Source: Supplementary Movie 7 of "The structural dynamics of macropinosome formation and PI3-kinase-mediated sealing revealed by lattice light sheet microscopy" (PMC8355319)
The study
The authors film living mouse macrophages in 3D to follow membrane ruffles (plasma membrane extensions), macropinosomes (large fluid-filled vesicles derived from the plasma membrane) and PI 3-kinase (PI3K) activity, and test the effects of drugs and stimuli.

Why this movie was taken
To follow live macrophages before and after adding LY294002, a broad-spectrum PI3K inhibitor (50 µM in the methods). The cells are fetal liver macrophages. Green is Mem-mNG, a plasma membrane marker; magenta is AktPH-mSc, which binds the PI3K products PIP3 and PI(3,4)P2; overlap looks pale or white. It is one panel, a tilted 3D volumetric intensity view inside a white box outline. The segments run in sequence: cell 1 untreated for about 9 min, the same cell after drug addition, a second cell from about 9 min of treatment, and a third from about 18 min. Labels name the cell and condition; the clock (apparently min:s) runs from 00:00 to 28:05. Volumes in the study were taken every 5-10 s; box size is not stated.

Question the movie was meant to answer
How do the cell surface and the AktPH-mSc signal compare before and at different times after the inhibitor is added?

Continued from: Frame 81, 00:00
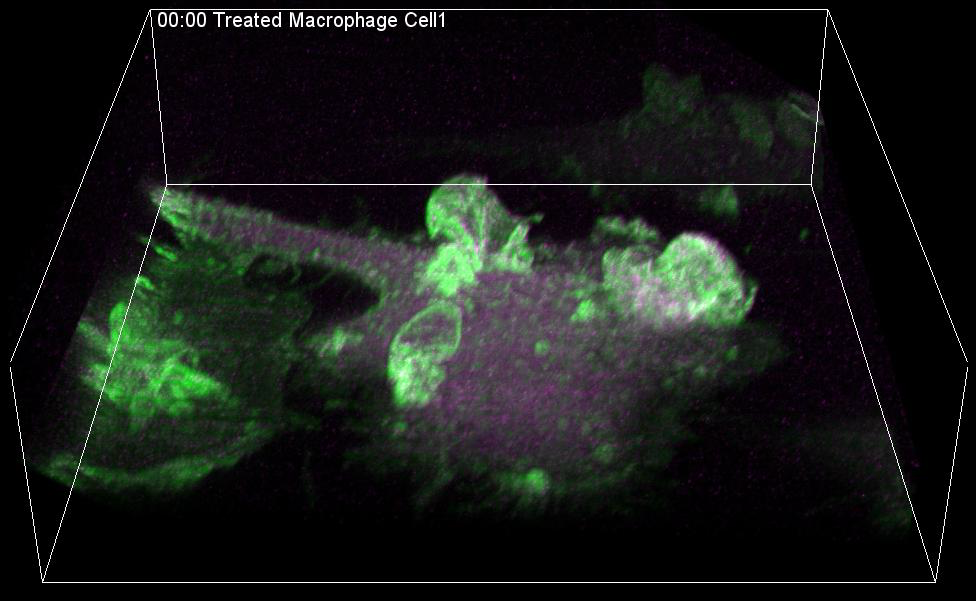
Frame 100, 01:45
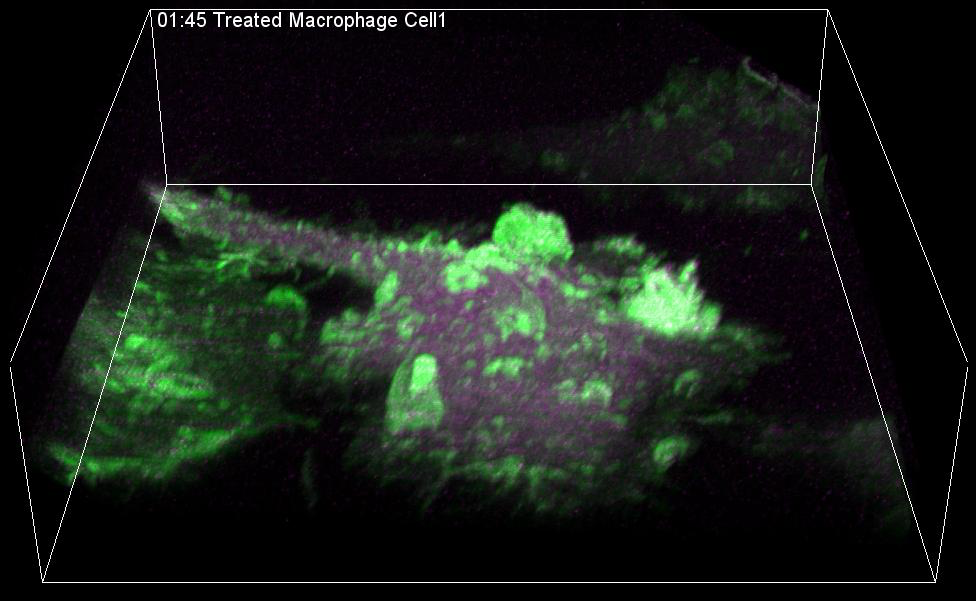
The treated macrophage loses its large ruffles but keeps protruding, so early inhibition seems to change ruffle size and organisation rather than stop actin-driven extension. The back-edge sheet collapses into dense, Mem-mNG-rich folds by 00:37. The far-right ruffle narrows to a spiky mass by 01:22. From 00:37, small folds multiply across the upper surface, with short curved ones at the near margin, and by 01:45 a rounded ruffle has grown from the back-edge debris. A neighbouring cell also exchanges tall ruffles for small folds, which favours a shared drug effect over chance.

No new AktPH-mSc focus forms on these protrusions, and the probe stays diffuse. The pale patch under the far-right ruffle becomes increasingly Mem-mNG-dominated after 01:00, consistent with falling PIP3/PI(3,4)P2, although packed membrane could mask weak signal. The central hollow disappears by 00:37, leaving a compact remnant beside which a flap later spreads, so it was probably an open cup that failed to seal.

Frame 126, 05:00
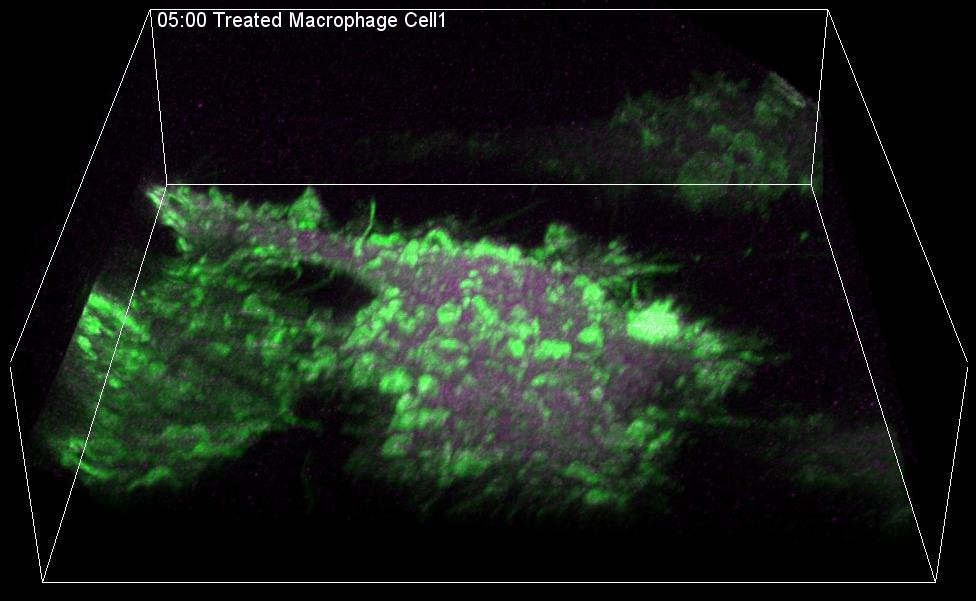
The treated macrophage shifts from large, short-lived ruffles to many small folds, and some of these now change little. Between 01:45 and 02:52 the back-edge ruffle narrows and collapses to a stub bearing a thin spike. Broad sheets can still form, as one spreads from the back edge and another at the near margin by 02:52, but both crumple by about 03:22. After that, small Mem-mNG-rich folds crowd the upper surface, several near-margin clumps keep their places until 05:00, and the far-right mass compacts into a smooth cap. Actin can probably still start protrusions, but without PI3K lipids they may not expand or resolve normally.

A few folds form rings, and a larger one near the centre at 03:52 breaks into clumps by 04:30, so it is more likely a failed cup than a macropinosome. AktPH-mSc stays diffuse throughout, consistent with sustained PI3K inhibition. The distant neighbour regains some broad rounded folds by 04:30, which weakens my earlier use of it as evidence for a uniform drug effect.

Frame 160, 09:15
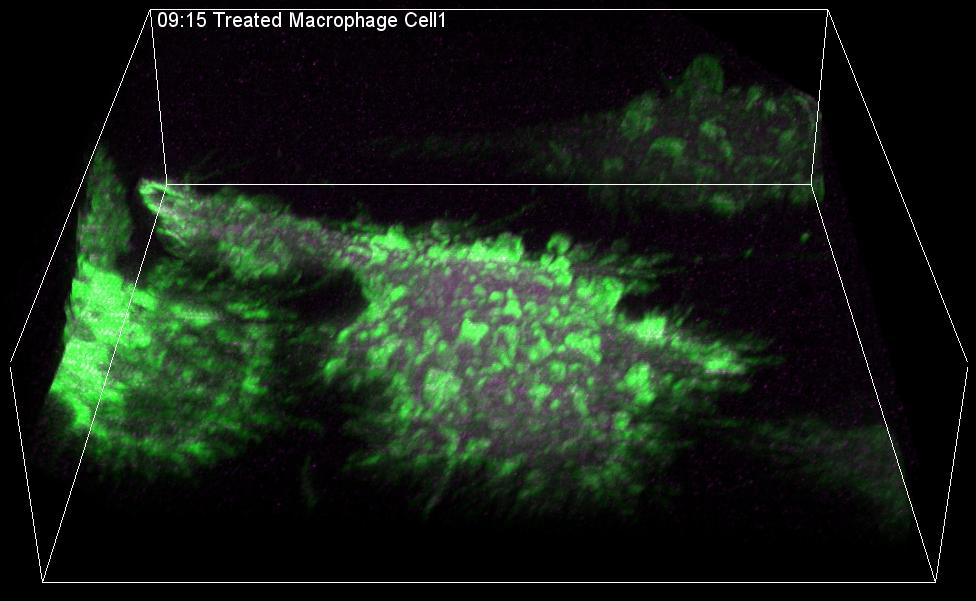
The treated macrophage settles into a state of many small folds: actin still renews protrusions, but they rarely expand into broad ruffles. Short Mem-mNG-rich folds crowd its upper surface throughout, while a fold on the long process swells around 06:22 and subsides by about 07:52. On the back edge, a small ruffle at 07:07 sends out a thin filament that lengthens into a long, upright spike by 07:52, bends over from 08:15 and has gone by about 09:00; a small rounded fold stands at its base from 08:07 and shrinks by 09:15. Such a thin, growing protrusion is probably a filopodium, so bundled actin can also extend in the drug. The compacted far-right cap slowly dwindles, so that membrane was not permanently arrested.

AktPH-mSc forms no new focus, consistent with continued PI3K inhibition. A pale loop persists at the process tip from about 07:07, but both markers overlap there, so folded membrane enclosing probe could explain it.

The adjacent cell draws back, opening a gap, and extends a tall sheet from its far side after 07:07. The distant neighbour also raises a rounded fold by 09:15. Larger protrusions therefore remain possible in the drug, though these cells may differ in sensitivity.

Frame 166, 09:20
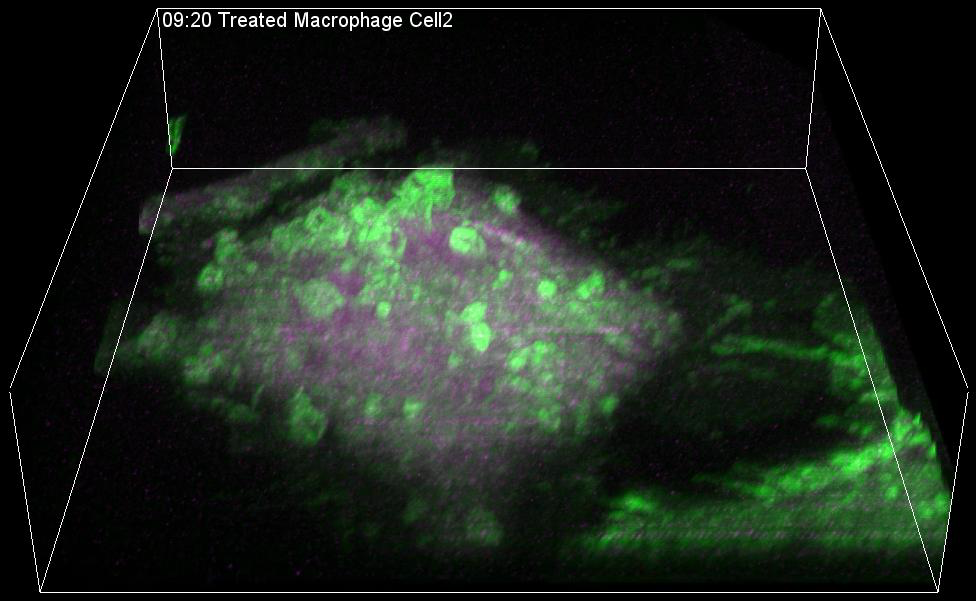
A second macrophage, treated for about nine minutes, shows a similar state in a different form: its actin still raises protrusions, but they are mostly small, separate, rounded folds rather than broad sheets. Some have Mem-mNG-rich rims around darker centres, like little cups, and a larger cluster stands along the back edge. Whether any are sealed, or are instead blebs or curled ruffles, cannot be told from one time point. The surface between them looks smoother than the first cell's crowded folds.

AktPH-mSc fills the cell body diffusely and marks none of these folds strongly, as expected if LY294002 keeps PIP3/PI(3,4)P2 low. Its greater prominence than in the first cell probably reflects probe expression or thicker cytoplasm, not renewed PI3K activity. A thin pale streak near the back edge could be residual lipid or a ridge seen edge-on. Without an untreated view of this cell, its fold shapes cannot be assigned to the drug alone.

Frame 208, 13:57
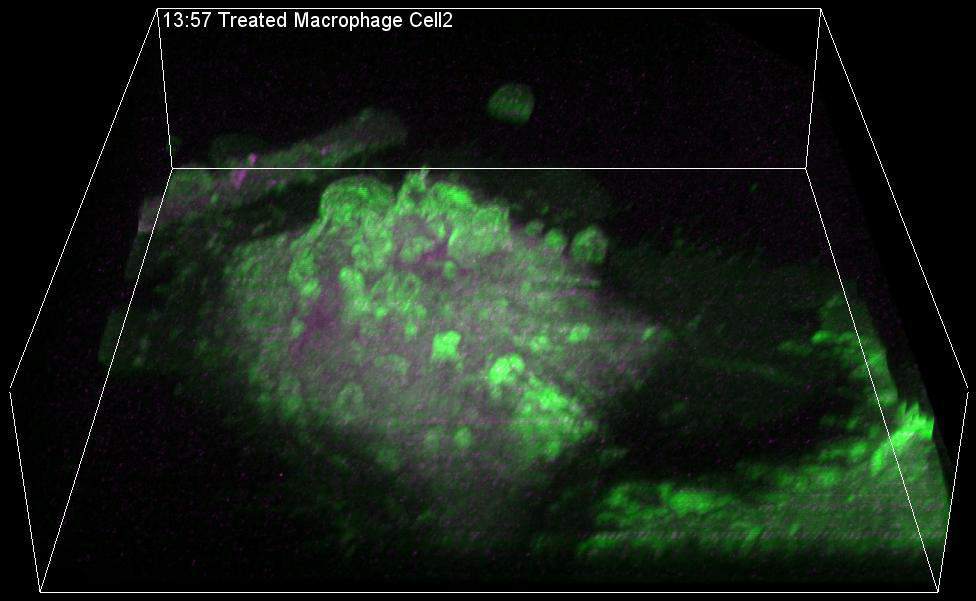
This treated macrophage keeps raising protrusions with little sign of PI3K lipid enrichment, but their turnover is uneven. On the back edge, folds build into a tall mass by 10:27, break down by 11:20, form another sheet by 12:12, fall to spiky remnants by 13:05 and regrow as broad rounded ruffles by 13:57. By contrast, a Mem-mNG-rich fold near the centre stays near its place throughout, while folds on the near flank gather into a lasting, dense cluster. Without PIP3/PI(3,4)P2, actin may start ruffles that often fail to mature or resolve. A large ring-shaped fold on the opposite flank at 10:05 shrinks to a small fold by 11:20, more like a collapsing cup than a sealed one. The adjacent cell raises a thin, wide sheet around 11:35 that crumples to a knob by 12:42.

AktPH-mSc stays diffuse in this cell, most visible between folds, probably where it shows the underlying cytoplasm. The pale back-edge streak weakens after 09:42 and is gone by about 12:20, so it was not a stable lipid domain. However, the narrow neighbour behind lights up with compact AktPH-mSc spots from 13:12, brightest at 13:20 and still present at 13:57. That peak matches the foci of the untreated first cell, so these are probably local PIP3/PI(3,4)P2 and inhibition may not be complete in every cell.

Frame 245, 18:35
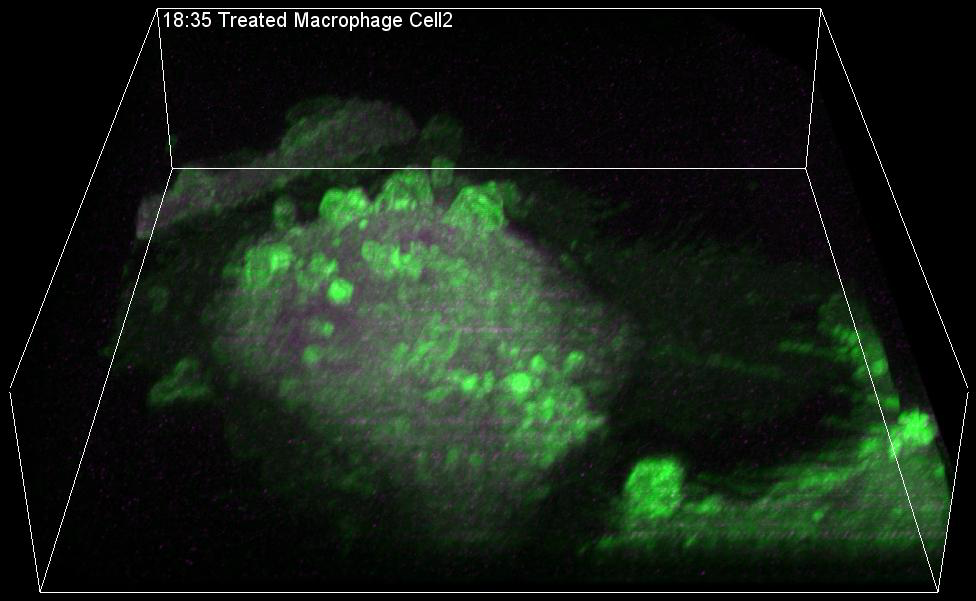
The treated macrophage gathers its larger protrusions into a few separate, rounded knobs along the back edge, while most of its upper surface smooths out. The back-edge ruffles pack into a dense mass by 15:27, then break into distinct knobs by 17:05. One swells until 17:50 and shrinks by 18:35. Actin may still raise membrane locally without PI3K lipids to organise it into broad sheets, though some knobs could be pressure-driven blebs. A central arched fold flattens after 16:20 without a visible vesicle.

By contrast, two Mem-mNG-rich clumps beside the near-flank cluster persist throughout, drifting slowly toward it as one shrinks; the cluster itself loosens into smaller folds. So these structures are slow to resolve rather than frozen.

AktPH-mSc stays diffuse in this cell. In the narrow neighbour behind, the spots are gone by about 14:12, but new small ones last from 16:27 to 17:20 and another flashes near 17:50. Each episode lasts about a minute or less, so they mark brief lipid signals or moving compartments, and PI3K activity probably escapes the drug there. The adjacent cell raises a large, rounded protrusion between 16:20 and 17:05, again showing that sizeable extensions remain possible.

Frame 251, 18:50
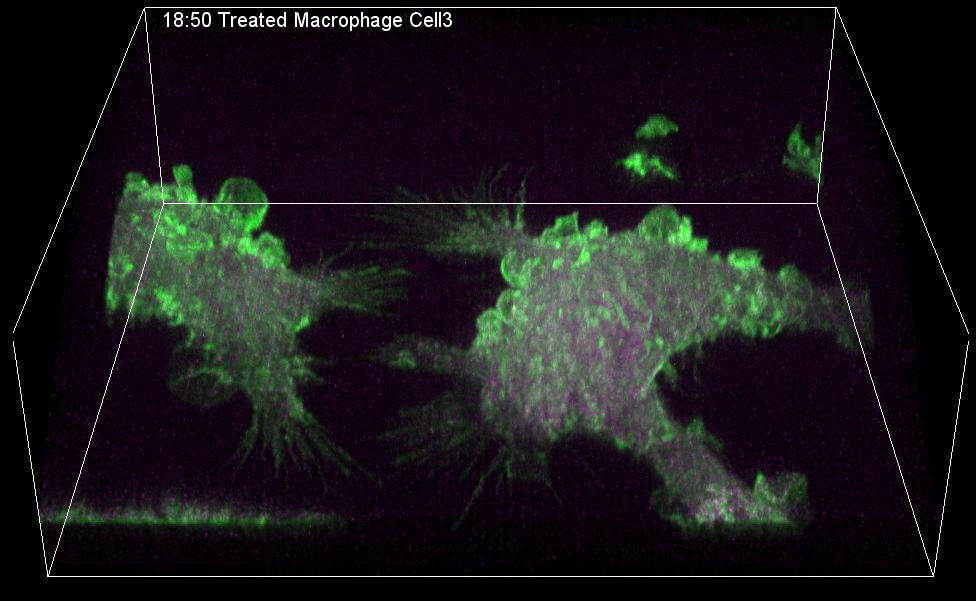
A third macrophage, treated for nearly 19 minutes, still raises membrane, but its protrusions are mostly small, curved folds crowded along its edges and processes. Two on the flank facing its neighbour have thin Mem-mNG-rich rims around dimmer interiors, like little cups or blebs. Only low ridges and dots mark the central body. Its spread processes end in fans of thin fibres, so it keeps its extended shape and probably its adhesion without strong PI3K signalling; whether the fibres are growing filopodia or retraction fibres left by withdrawal cannot be told yet.

AktPH-mSc fills the body without a sharp focus on any fold. Its broad central prominence probably reflects thick cytoplasm, consistent with low PIP3/PI(3,4)P2. The foot of the near-side process looks paler, but both markers brighten there, so folded membrane could explain it. The neighbour bears a larger rounded fold and a faint, thin-walled balloon, so sizeable protrusions can exist late in treatment. With no untreated view of this cell, its shape cannot be credited to the drug alone.

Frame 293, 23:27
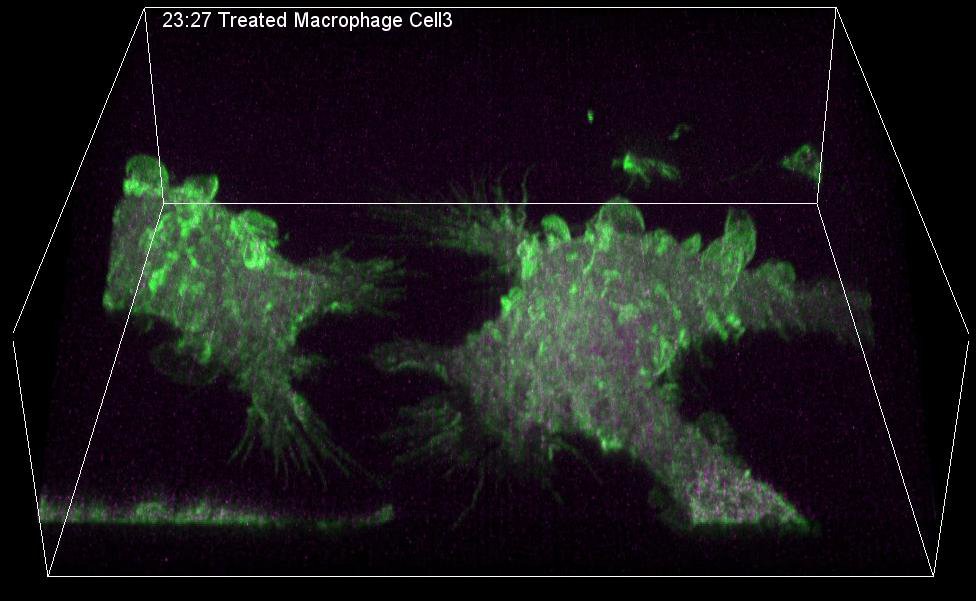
The third macrophage renews its protrusions continually, but as separate domes and lobes that seldom join into broad walls. Along the back edge, one rounded fold swells by 19:05 and another broad one stands nearby by 19:57; both sink by 20:50. A dome rises by 21:42, then several thin-rimmed lobes by 22:35, and a tall leaf-like sheet by 23:27. Actin probably still drives these, though the roundest could be blebs. The cup-like folds facing the neighbour crumple by 19:57 without a visible vesicle, while a faint, flat lamella spreads from the process on that side after about 21:50. Short folds also multiply over the previously smooth body.

AktPH-mSc stays diffuse even as these protrusions enlarge, consistent with sustained PI3K inhibition. The fibre fans largely keep their positions, favouring anchored retraction fibres over active filopodia.

In the near-side process, dark round spaces with pale borders are clear from 19:05. The volume boundary probably cuts this foot open, so they are probably vacuoles or macropinosomes, and I now doubt that folded membrane explains its paleness. In another film of this study, an untreated macrophage already holds many such spaces, so they need not be an effect of the drug.

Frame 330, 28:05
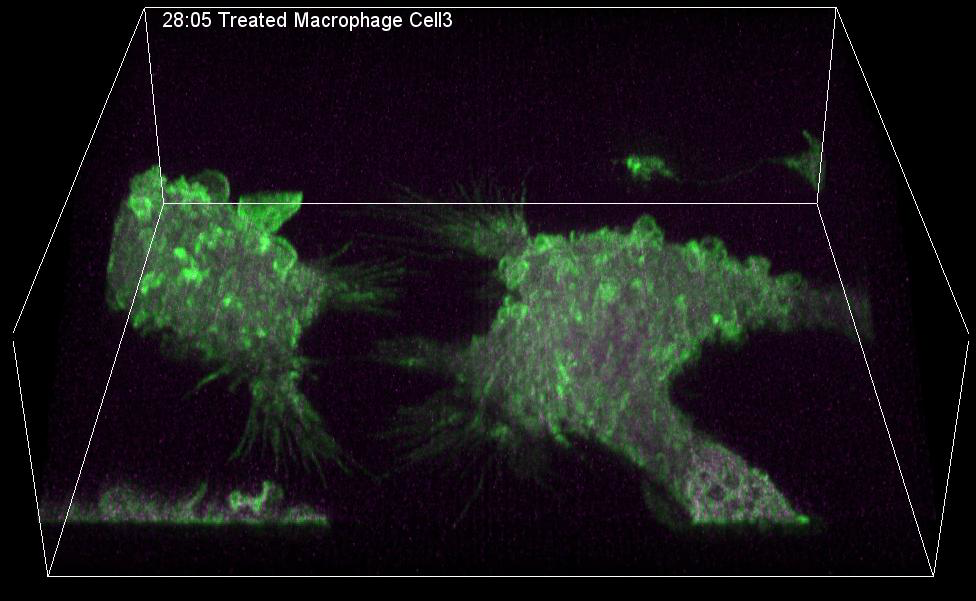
The third macrophage keeps ruffling to the end of the treatment, but its protrusions stay small. Its leaf-like sheet and broad domes collapse by 24:12, and the back edge then carries mainly a changing row of short, rounded knobs. On the process facing the neighbour, the flat lamella folds up at 23:35 and stands as a thin-rimmed flap from 23:50 to 24:20, then crumples from 24:27; a new faint lamella spreads there by 26:05. A lamella can thus still become a ruffle in the drug, with no visible AktPH-mSc focus, whereas ruffle expansion probably depends more on PI3K. The block is not absolute. The neighbour raises a wide sheet by 28:05, its flat top probably clipped by the volume limit. Another cell, cut open by the volume boundary, makes a hollow loop at 25:35 that crumples by 26:20, and a broad sheet at 27:35 that folds down by 28:05.

The fibre fans again hold their places, supporting anchored retraction fibres. The near-side foot keeps its dark, pale-bordered spaces without a clear increase in size. In other cells, selective Vps34 inhibition swells endosomes, extensively after about an hour (PMC8946653), and LY294002 can also block Vps34. The lack of growth here favours pre-existing vacuoles or macropinosomes.

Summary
Macropinocytosis begins when actin raises membrane ruffles; in macrophages, PI3K lipids are known to help these mature into cups and close. Before treatment, the first cell replaced large ruffles within tens of seconds. AktPH-mSc marked only some of them. One domain near the margin faded and revived, was almost gone by 08:37, and faintly returned by 09:15; one ruffle beside it had its own pulse (01:45 to 02:30), and foci appeared beside the process (03:30) and in the crook (06:52 to 08:15). A large bowl-like ruffle formed by 06:15 and collapsed by 06:52, and no macropinosome closure could be confirmed. Strongly AktPH-enriched membrane had already shrunk more than tenfold before the drug.

After LY294002, bright AktPH-mSc foci were absent from all three followed cells. The first cell's large ruffles collapsed within about 01:45 of the treated clock, and after scattered broader sheets until about 03:00, small folds predominated to 09:15. The second cell (09:20 to 18:35) made rounded folds and knobs, with some broad back-edge ruffles and slow-resolving clumps. The third (18:50 to 28:05) made small domes, occasional taller sheets and short knobs while its fibre fans held. Actin probably kept initiating protrusions that seldom expanded.

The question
The movie answers partly. In the first cell, large sheets and sharp AktPH-mSc foci (pre-treatment 00:00, 04:07, 09:15) give way to smaller folds and diffuse probe (treated 01:45 to 09:15). Much of the fall in AktPH-mSc signal preceded the drug, so the fair comparison is with the last three untreated minutes: bright foci then appear in 9 of 23 time points, against none of 75 after treatment. Bleaching alone is an unlikely cause, since in an untreated cell of this study (Supplementary Movie 1) diffuse probe halved over about 12 min while foci stayed bright. Loss of foci fits the drug, but the gap between segments and the earlier decline leave its size uncertain. Time dependence is uncertain because the later cells have no untreated views; the authors describe ruffling as starting to return in the second cell. There is no vehicle control, diffuse probe cannot exclude low residual lipid, and larger protrusions still arise (13:57, and the neighbour at 28:05). A neighbour of the second cell shows foci from 13:12, as bright as untreated ones, and again from 16:27. Effects on macropinosome closure are not answered.

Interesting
1. Untreated ruffles grew large without strong AktPH-mSc enrichment (04:07, 06:15), yet large ruffles became rarer in the drug. Earlier work reported that LY294002 blocks macropinosome formation but not ruffling or actin assembly (PMC4179697), and another treated cell of this study (Supplementary Movie 6) makes a large ruffle without AktPH enrichment. Low, unresolved PI3K lipid may suffice, or LY294002 may act on other targets such as mTOR. I am confident of the mismatch, not its cause. Isoform-selective inhibitors and a more sensitive PIP3 sensor, with a membrane-bound control, could separate these.

2. One PI3K-active region faded and revived over about nine minutes while its ruffles turned over. Local receptors or adhesions might keep it excitable. I am moderately sure it is one site, since projection could merge neighbours. Tracking it in 3D with receptor and adhesion markers, then activating PI3K locally by light, would test this.

3. The third cell's foot contained dark, pale-bordered spaces, clear from 19:05. Untreated macrophages here hold similar ones (Supplementary Movie 1), and these did not clearly grow, so pre-existing vacuoles or macropinosomes are likelier than swelling from Vps34 inhibition. Filming before treatment with fluid dextran and a PI3P probe, and comparing a Vps34-selective inhibitor, would settle it.

